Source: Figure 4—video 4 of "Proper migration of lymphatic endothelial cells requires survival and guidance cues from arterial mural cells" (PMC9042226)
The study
The authors image the trunk of living, anaesthetised zebrafish embryos to ask which neighbouring cells and signals influence lymphatic endothelial cells (LECs) as the trunk lymphatic network forms. They use reporter lines, cell ablation and inhibitors.

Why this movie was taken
It tests chemokine signalling. The embryo is Tg(fli1a:GFP);Tg(lyve1b:mCherry), treated with 20 μM AMD3100, which inhibits the chemokine receptor Cxcr4; controls in E3 water were filmed separately. The drug was added at 51 hours post fertilization, after LECs had reached the horizontal myoseptum. lyve1b marks veins and lymphatics; fli1a:GFP is an endothelial reporter. The colours are not stated: white is probably lyve1b and magenta probably fli1a. Single-panel confocal stack projection, trunk overview, imaged from 51 hours post fertilization. The printed clock (apparently h:min:s) runs from 00:00:00 to 13:45:00 in the last usable frame. No scale bar is visible.

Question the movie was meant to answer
How do LECs in the trunk behave over time when Cxcr4 is inhibited?

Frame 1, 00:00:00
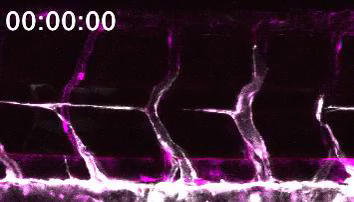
The trunk vasculature of this two-day zebrafish embryo is building its first lymphatics from veins. The posterior cardinal vein, strongly positive for lyve1b, runs along the ventral side, with the dorsal aorta, carrying mainly the fli1a signal, just above it. Intersegmental vessels climb from these trunks toward the dorsal anastomotic vessel. In other work, secondary sprouts from the vein either join intersegmental vessels and make them venous or deliver LEC precursors to the horizontal myoseptum. From there LECs normally migrate up and down, mostly along arterial intersegmental vessels, and later assemble the trunk lymphatics. Cxcl12 made at the myoseptum and by arteries is thought to guide them through Cxcr4, so adding AMD3100 now tests the step after arrival.

LECs already occupy the myoseptum as thin lyve1b-positive strands, one spanning the gap between two intersegmental vessels and another ending freely partway across a segment. The two middle vessels carry lyve1b along hollow walls, so they are probably venous; the vessel to their left lacks it dorsally and is probably arterial, with a lyve1b-positive sprout linking vein to myoseptum beside it. A short, thin sprout also rises from the vein. This is the starting state, so no drug effect can be judged yet.

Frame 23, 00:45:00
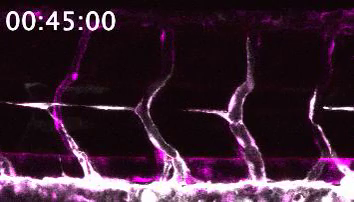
The LECs remain active 45 minutes into filming, and one has let go of a neighbour. The LEC entering from the tailward segment bridged to the lyve1b-positive cell beside the last vessel with a fine process at 0:15 and 0:30, but by 0:45 it has pulled back, opening a gap. Early contact was therefore reversible. Those in the strand crossing the probable arterial vessel have gathered into thicker, spindle-shaped bodies on either side of it, obvious by 30 minutes, while the strand stays anchored along the myoseptum. This could be cell bodies shifting or contracting along the strand. The free-ending process keeps probing with little net advance.

Dorsally, a lyve1b-positive process has lengthened along the upper part of the wide vessel, probably a venous endothelial cell creeping up its wall, though an LEC on its surface would look similar. The cell beside the last vessel also stretches dorsally. The wide vessel has meanwhile narrowed and its wall pinches in at the myoseptal branch, suggesting wall remodelling or altered filling with blood.

No LEC has clearly left the myoseptum, but this is too early to attribute to Cxcr4 inhibition.

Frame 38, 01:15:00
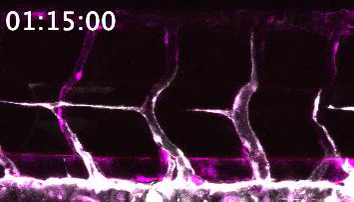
The LECs are still reshaping within the myoseptum rather than leaving it. In the strand crossing the probable arterial vessel, the spindle-shaped thickenings seen at 45 minutes have flattened into a thinner, more even strand, with lyve1b-positive material now concentrated where it meets that vessel. This reversal suggests cell bodies stretching or sliding along the strand; pooling at the artery could be an early contact, but no branch follows the vessel up or down yet. The free-ending process has kept its length once whole-embryo drift is allowed for.

The wide, probably venous vessel has lost the constriction below its myoseptal branch, mostly by 60 minutes, and its lumen now runs smoothly past it. The earlier pinch was therefore temporary, probably from endothelial cells rearranging at the junction or changing blood filling. Beside the probable artery, the venous sprout's looped base has become more compact, perhaps as its cells draw together.

Without the control, this stasis cannot yet be attributed to Cxcr4 inhibition.

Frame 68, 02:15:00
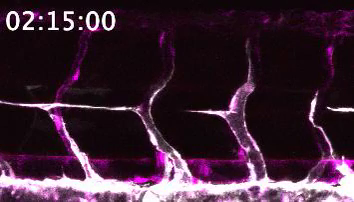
The LECs remain confined to the horizontal myoseptum after another hour, and their activity is still internal to the strand. The lyve1b-positive material that had pooled where the strand crosses the probable artery has thinned out. A slight spindle-shaped thickening now sits near the strand's other end, beside the probable venous vessel, visible from about 2 h. That fits a cell body sliding along the strand, though cells here cannot be followed individually. The pooling therefore did not lead to migration along the artery: no branch climbs or descends it.

The free-ending process has gained no ground once drift is allowed for, and the short venous sprout has become stubbier, perhaps retracting. Just below the myoseptum, a fli1a-rich part of the probable artery looks broader and lies closely against the lyve1b-positive sprout, perhaps through arterial cell rearrangement or vessel filling.

Persistent contact without departure would fit lost Cxcr4 guidance, but LECs may also normally pause here, so only later frames and the control can distinguish these.

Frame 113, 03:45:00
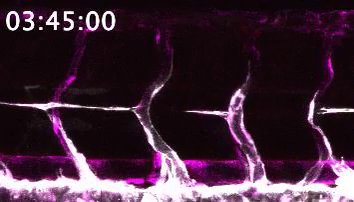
The LECs still have not left the myoseptum, but one is advancing along it. The LEC entering from the tailward segment, kept away from the lyve1b-positive cell beside the last vessel since its early withdrawal, sends a fine tip back across the gap from about 3:15. By 3:45 the tip is forked and again nearly touches that cell. Migration or process growth along the myoseptum is therefore still possible in AMD3100. The free-ending process reaches its longest extent at about 3:30 and draws most of the gain back by 3:45, and no branch follows the probable artery up or down.

The wide, probably venous vessel remodels abruptly between 3:00 and 3:15. Its dorsal lumen narrows into a compact, lyve1b-positive segment, which later partly reopens with a thicker, uneven wall. The lyve1b-positive process above it shortens, reversing its earlier lengthening. Endothelial rearrangement or altered blood filling could explain this.

At the same time, the broad base joining this vessel to the free-ending LEC process thins to a slender attachment with small gaps. The LEC is probably separating from the venous wall, though vessel narrowing alone could also pull the junction apart.

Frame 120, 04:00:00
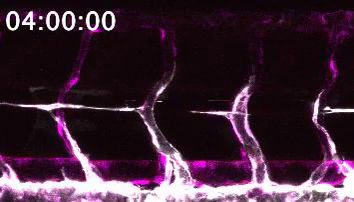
The LECs remain in the myoseptum over this 15-minute step, still rearranging in place. In the strand between the probable artery and the next, probable venous vessel, the spindle-shaped thickening has shortened toward the venous junction, by more than the embryo's drift. This fits a cell body contracting or sliding along its own process, although slight movement during scanning blurs detail here. The LEC entering from the tailward segment has drawn its forked tip into a blunter knob, still almost touching the neighbouring lyve1b-positive cell, so its advance has paused.

The wide venous vessel continues to recover: its compact dorsal segment has reopened into a smoother, tapering lumen, consistent with re-inflation or wall cells spreading out. The venous sprout beside the artery has slimmed, with a faint flap spreading at its base. The short sprout from the vein is thin and slightly longer again, so its earlier shortening was probably part of extension-and-retraction cycling. No LEC branch follows the artery yet.

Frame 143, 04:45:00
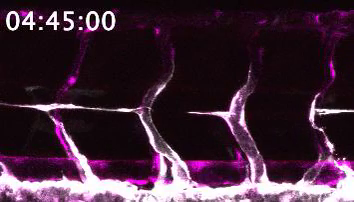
The LEC entering from the tailward segment has resumed its advance and now appears to touch the lyve1b-positive cell beside the last vessel. The gap at its tip narrows by 4:15 and looks closed from 4:30, though a projection cannot prove a junction. LECs can therefore still extend and meet partners along the myoseptum in AMD3100. Below that contact, the lyve1b-positive strand turns jagged and beaded from 4:30, with bright specks near the aorta. This could be vigorous protrusion, thinning before detachment, or cell fragmentation.

On the wide venous vessel, the free-ending LEC process has regained a broad, wedge-shaped base without lengthening. This weakens my 3:45 suggestion that it was separating; vessel narrowing probably stretched the junction temporarily. The lyve1b-positive wall above also extends dorsally again.

The short venous sprout withdraws to a stub after 4:30, continuing its cycling. The fli1a-rich arterial wall now runs farther along the neighbouring sprout, but no LEC branch follows the artery.

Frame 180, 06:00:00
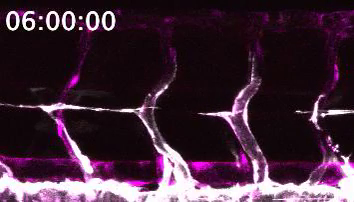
The LEC system is losing its ties to the vein while still exploring along the myoseptum. Beside the last vessel, the jagged lyve1b-positive strand parts at about 5:00, leaving a gap below the myoseptal cell, and its lower piece breaks into bright specks by 5:45–6:00. This favours thinning and detachment with shed cell fragments over vigorous protrusion. At the probable artery, the sprout thins below the myoseptum, and its lyve1b-positive material gathers into a blunt lower end that looks nearly separated from the vein at 6:00. That cell may be detaching too. In other work, lymphatic precursors separate from the vein as they mature, so this need not be a drug effect.

At the myoseptum, a fine thread from the strand, already lying across the probable venous vessel, pushes past its tailward wall from 5:15. Another projects headward past the last vessel from 5:15 and is longest at 5:45. The free-ending process facing into the gap shortens slightly, so the two ends have not met. Axial probing therefore continues in AMD3100, yet no LEC branch follows the artery. On the probable vein crossed by the thread, a lyve1b-positive spot appears on the headward wall above the myoseptum from 5:45, perhaps the front of a venous wall cell.

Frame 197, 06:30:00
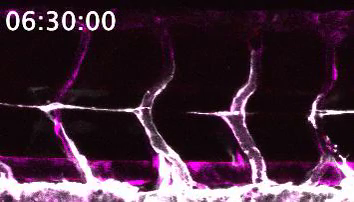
The LECs keep trading extension for retraction along the myoseptum. The free-ending process has lengthened toward its neighbour by more than the embryo's drift, through 6:15 and further by 6:30. By 6:30 a brighter lyve1b-positive band crosses the wide venous vessel at its base, with a faint process emerging on the tailward side. The cell is probably stretching over or around the vessel rather than remaining a side branch of its wall, although a projection cannot show which. Meanwhile, the two fine processes noted at 6:00, one facing this cell and one headward past the last vessel, have withdrawn by 6:15, so they were transient probes and the gap stays open.

At the probable artery, the sprout's blunt lower end has spread back onto the vein, so my suggestion that it was detaching was premature. The artery's dorsal fli1a-rich swelling flattens as that segment widens, probably wall cells spreading around a lumen. Beside the last vessel, the strand remains broken. Still no LEC branch follows the artery.

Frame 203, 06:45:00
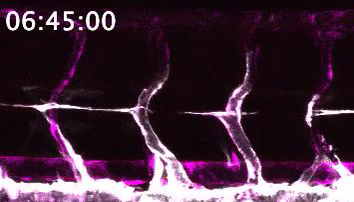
The LECs have resumed probing along the myoseptum. The strand again sends a fine, apparently forked process tailward past the probable venous vessel, where a similar one had withdrawn by 6:15. This repetition at the same site suggests exploratory, filopodia-like cycling rather than failed migration. The cell across the wide venous vessel also extends its tailward process, now brighter and clearly beyond the wall, while its headward end gains little after allowing for drift. Growth from both ends supports an LEC lying across the vessel, although overlap in the projection remains possible. The gap between the two cells stays open.

Beside the last vessel, the broken strand has not rejoined. Fewer bright specks remain, and the spiky venous stump below them looks slimmer, consistent with fragment loss and retraction.

A short, thin spike rises from the vein near the probable artery. No LEC branch follows that artery, so axial protrusive activity persists in AMD3100 without visible dorsal or ventral departure.

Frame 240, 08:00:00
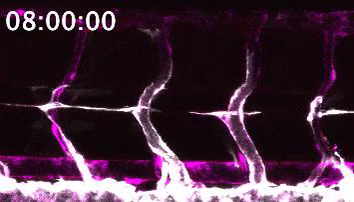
LECs show their first clear departures from the myoseptum, one dorsal and one ventral. Where the strand crosses the probable artery, a lyve1b-positive process rises along its dorsal wall. It is faint at 7:00, clear by 7:15, and by 8:00 a bright curve more than a quarter of the way to the dorsal vessel, with its tip diverging tailward. Over the same hour the lyve1b-positive cell beside the last vessel sends a thin process down that vessel's headward wall, approaching the aorta by 7:30 and still present at 8:00. AMD3100 has therefore abolished neither direction of protrusion. Inhibition may be incomplete or other cues may contribute; no cell body has visibly moved, so both may be transient probes.

Elsewhere, cycling continues. The strand's fine tailward process shrinks to a knob at 7:15, then re-extends by 8:00, and the gap stays open. On the probable vein it crosses, a lyve1b-positive front climbs the headward wall above the myoseptum and brightens. Venous endothelial cells displace arterial ones upstream, hence dorsally, in venous intersegmental vessels in other work (PMC6294260), so this is probably wall replacement, though an LEC on the wall would look similar. High above this vein, a faint lyve1b-positive cell appears near the dorsal vessel by 7:45.

A fli1a-rich stub on the aorta lies against the wide venous vessel, probably the remnant of its former arterial connection.

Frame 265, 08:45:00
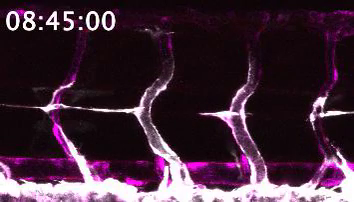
The LEC at the probable artery is now committing to dorsal growth along that vessel. Its lyve1b-positive process persists at every time point, brightens, and lengthens along the arterial wall to about a third of the way to the dorsal vessel. The tip that diverged tailward at 8:00 now lies against the artery, so a brief transient probe looks less likely. Artery-associated extension therefore occurs in AMD3100, perhaps through residual Cxcr4 activity or other arterial cues, although no cell body has clearly moved up.

Ventral contacts weaken instead. The thin lyve1b-positive link from this LEC to the venous sprout breaks at 8:30 and is only faint at 8:45. Beside the last vessel, the process that ran down toward the aorta shortens from 8:30 to a bright spur, behaving as a probe rather than a lasting ventral route.

Meanwhile, axial probes withdraw. The strand's tailward process past the venous vessel is lost by 8:30, while the cell across the wide vessel shortens at both ends by more than drift, widening the gap. At the last vessel, the looped cell raises a small dorsal spike by 8:45, too new to call migration.

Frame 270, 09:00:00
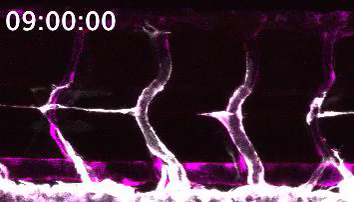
The LEC at the probable artery holds its dorsal extension but pauses: once drift is allowed for, the tip gains almost nothing, while fine new spikes sprout headward from the bend in its process. These are probably filopodia sampling the surroundings while the process stays on the arterial wall, so the earlier growth is being maintained rather than reversed. No cell body has clearly followed it.

The cell at the wide venous vessel has lost most of its tailward process, leaving a small nub, while its headward end holds. Its loss from one side continues the withdrawal noted at 8:45, and the myoseptal gap remains open. At the last vessel, the looped cell keeps its dorsal spike and its apparent contact with the neighbouring LEC.

High on the next, probably venous vessel, a lyve1b-positive cell near the dorsal anastomotic vessel extends clearer, forked processes. Its identity is uncertain, but protrusive activity clearly persists in AMD3100.

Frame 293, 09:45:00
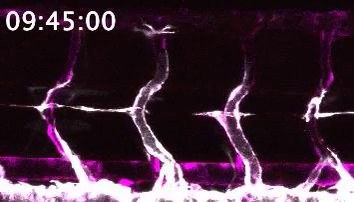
The LECs have swung back to axial probing, reversing the withdrawal seen at 8:45 and 9:00. At the wide venous vessel, the lost tailward process regrows from about 9:15 and extends well past the wall by 9:45, while the headward tip gains little beyond drift. From 9:30 the strand also sends a fine process back across the neighbouring venous vessel, emerging as a small forked tip where earlier probes withdrew. Regrowth at the same places points to persistent sites of protrusion rather than progressive failure.

At the probable artery, the LEC withdraws its headward spikes and its dorsal process lies smoothly along the arterial wall. After a brief setback at 9:15, its tip creeps up to a little under half way to the dorsal vessel, so growth is slow rather than stopped. Its thin link toward the venous sprout returns until 9:30 and is broken into fragments by 9:45. A thickening in the strand behind it, from 9:30, may be a cell body that has not followed. Beside the last vessel, the ventral process is gone while the dorsal spike lengthens slightly.

Near the dorsal anastomotic vessel, the lyve1b-positive cell extends longer forks in both directions. AMD3100 clearly leaves protrusive activity intact, but sustained cell displacement is still not evident.

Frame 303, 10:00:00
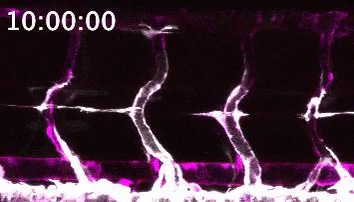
The LEC at the probable artery has pulled in its last ventral process while keeping its dorsal one. The short lyve1b-positive spur that still pointed down from the myoseptal junction at 9:45 is gone by 10:00, probably the final remnant of the link to the venous sprout that was fading at 8:45. The dorsal process thickens along the arterial wall and its tip becomes kinked and spiky against the fli1a-rich segment, with little net gain. The cell seems to be consolidating dorsally. In the strand behind it, the thickening turns knobby, with a sharper edge facing the artery, but gets no nearer.

Axial probes retract again: the strand's tip past the venous vessel disappears, and the wide vessel's tailward process shortens onto a broader base while its headward end holds.

At the last vessel, a faint lyve1b-positive line now appears above the looped cell, possibly its dorsal spike lengthening. Near the dorsal anastomotic vessel, the forks extend slightly farther.

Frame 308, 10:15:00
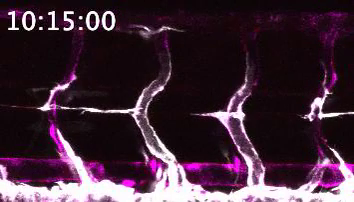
The LEC across the wide venous vessel redistributes rather than moves on. Its tailward process shrinks to a blunt nub, the lyve1b-positive band over the vessel becomes broader and more continuous, and its headward tip gains a little against the embryo's drift. The cell may be drawing material in from one side while probing from the other; the myoseptal gap stays open.

At the last vessel, the faint line above the looped cell persists and extends higher, supporting real dorsal growth along that vessel, while the lower end of the loop sends short spikes headward. At the probable artery, the dorsal process holds without clear gain. The thickening in the strand behind it now carries a short, hooked ventral spur, so the presumed cell body is probing in place rather than following.

At the base of the next venous vessel, a thin lyve1b-positive process hangs ventrally from the wall beside the fli1a-rich stub. It may be a loose end of a venous wall cell; movement during scanning splits the wall below it here, so remodelling cannot be judged. AMD3100 still permits protrusion at several sites, without clear cell displacement.

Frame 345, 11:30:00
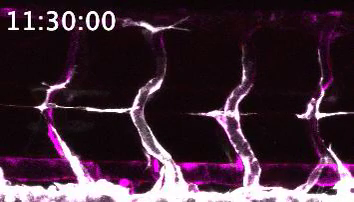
LECs are now growing dorsally along a second vessel. Beside the last vessel, the faint line becomes a continuous lyve1b-positive process. It climbs from 10:15 to about four-fifths of the way to the dorsal vessel by 11:00, then holds that height, while the loop opens so that the LEC entering from the tailward segment runs straight into it and the rest of the loop shrinks to a spur. The lyve1b-poor dorsal wall suggests an artery, although a hollow lyve1b-positive tube joins this vessel's base to the vein. Sustained extension at two sites makes a chance probe unlikely in AMD3100, though whether Cxcr4 is fully blocked is unknown and no cell body has clearly followed.

From the same junction, a fine, beaded process also descends along the tailward wall from 10:30. Its lower end appears to meet the venous stump at 10:45, and it remains thin at 11:30, so ventral exploration occurs without becoming a substantial route.

At the first probable artery, the dorsal process gains only a little and regrows headward spikes at its bend from about 11:15. Across the wide venous vessel, the tailward process re-extends as a fine thread, while the headward tip gains little and the gap persists. Near the dorsal anastomotic vessel, the lyve1b-positive cell brightens and lengthens its forks.

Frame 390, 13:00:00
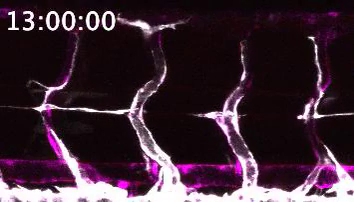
LECs are now extending far along both probable arteries toward the dorsal anastomotic vessel. At the last vessel, the lyve1b-positive process resumes climbing by 12:00, reaches the level just below the dorsal vessel by 12:15 and then turns its blunt tip headward. It also becomes thicker and brighter, so part of the cell body may have moved in, though no discrete body can be followed. At the first artery, slow creeping gives way to rapid growth from 11:45. A thin line is about two-thirds of the way up by 12:00 and close to the top by 13:00, while its headward spike becomes a long, curled probe. AMD3100 as given here therefore does not prevent sustained growth along arteries.

Ventral contacts stay slight. The fine process descending beside the last vessel fades by 12:15, but a thin, beaded line reappears from about 11:45 between the first artery's LEC and the venous sprout. It is intermittent but clear at 13:00; either cell could have extended it.

Axial growth lags: the LEC across the wide venous vessel sends fine threads from both ends at about 12:00–12:30, then shortens, and the strand shows only a small tip past its neighbouring venous vessel from 12:30. The gap persists.

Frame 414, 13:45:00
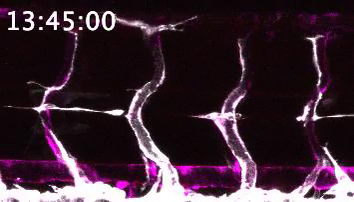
The LECs are consolidating their dorsal routes, and one lets go of a vein. Along the first probable artery, the new lyve1b-positive process brightens into a continuous, beaded line and ends in a small hook just below the dorsal vessel. Along the last vessel, the tip that had turned headward now also spreads tailward, forming a T. It may be branching where arterial guidance gives way to cues near the dorsal vessel.

Between 13:30 and 13:45, the strand beside the first venous vessel gathers into a rounded, bright end just short of the wall, and its small tip beyond the vessel is gone. A cell body probably contracted or slid there as adhesion was lost. The LEC across the wide vessel draws its tailward process into a ragged knob without clear headward gain, so the myoseptal gap persists.

Ventrally, the thin beaded link between the first artery's LEC and the venous sprout persists, most complete at 13:15, and a short spur points down from the cell at the last vessel. Ventral protrusion is therefore possible, but no thick or continuous LEC route has formed below the myoseptum. At the end, AMD3100 has not blocked arterial growth here; whether it was slowed or the network left incomplete needs the control.

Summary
Zebrafish trunk lymphatics form when LEC precursors leave the cardinal vein, pause at the horizontal myoseptum, then migrate dorsally and ventrally, in other work mainly along arteries using Cxcl12–Cxcr4 signalling. Here LECs already occupied the myoseptum when AMD3100 treatment began. Through about 7 h they mostly reshaped, extending and retracting along the myoseptum; one touched its neighbour at 0:15–0:30, withdrew, and touched it again by 4:30. The lyve1b-positive strand beside the last vessel parted from its venous base at about 5:00. Dorsal growth along the first probable artery began at 7:00, covered a third of the way by 8:45, crept until 11:30, then sped up and neared the top by 13:00. A second process climbed the last, probably arterial, vessel at 10:15–11:00 and neared the dorsal vessel by 12:15. Ventral processes were thin: two beside the last vessel were transient (7:00–8:45 and 10:30–12:00), and an intermittent beaded link to the venous sprout appeared at the first artery from 11:45. The gap in the myoseptal strand remained. Cell displacement was unproven, because cytoplasmic-type labelling without nuclei shows processes better than cell bodies.

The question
Under AMD3100, LECs stayed protrusive and eventually grew dorsally along both probable arteries, but late and without a substantial ventral route. Compare 0:00, 4:00 and 6:45, with LECs at the myoseptum, with 10:00 and 13:45, showing dorsal growth. In the E3 control movie, LECs had largely cleared the myoseptum between vessels by about 2:30. Lyve1b-positive cells lined the ventral part of an artery by about 6:00 as a lasting strand, and a dorsal process starting at about 4:00 neared the dorsal vessel by about 8:45. In the treated embryo the strand was retained for all 13:45, dorsal growth began about 3 h or more later, and arrival was 3.5–4 h later. Delayed departure and weak ventral growth therefore fit Cxcr4 inhibition, while dorsal growth argues against an absolute need for Cxcr4 only if inhibition was effective. This compares one embryo of each kind, with different starting arrangements of cells and vessels. A second treated embryo with other reporters also kept cells at the myoseptum, with only a short dorsal extension. Counts across embryos and evidence of receptor block are still needed.

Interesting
First, dorsal processes appeared on both probable arteries, while no myoseptal LEC process clearly tracked the two probable veins dorsally. A lyve1b-positive front did climb one vein's wall from 5:45 to 8:30, but probably as venous cells replacing arterial ones, known from other work (PMC6294260). Arterial cues other than Cxcl12, or residual Cxcr4 activity, could guide the LECs. Confidence is moderate for the association, low for the mechanism. The last vessel also has a hollow connection to the vein, so its arterial identity needs an arterial reporter; LEC-nuclear reporters, cxcr4 mutants or arterial ablation could test the rest.

Second, LECs repeatedly probed across the two probable veins at the same places, retracted, and left the gap open (4:15–13:45), when control strands had already left. Local adhesion or matrix may hold them and set protrusion sites while lost guidance limits departure. Cycling is clear; its cause is a guess. High-resolution actin and matrix imaging in treated and control embryos could test it.

Third, a lyve1b-positive cell near the dorsal vessel, above a probable vein, appeared by 7:45, became forked by 9:00 and spread both ways by 13:45. It might be an LEC outside the myoseptal route, a venous cell or another lyve1b-expressing cell. A similar cell appears above a vein in the control by about 6:00, so it is probably not a drug effect. Photoconversion and a prox1 reporter could establish origin and fate.

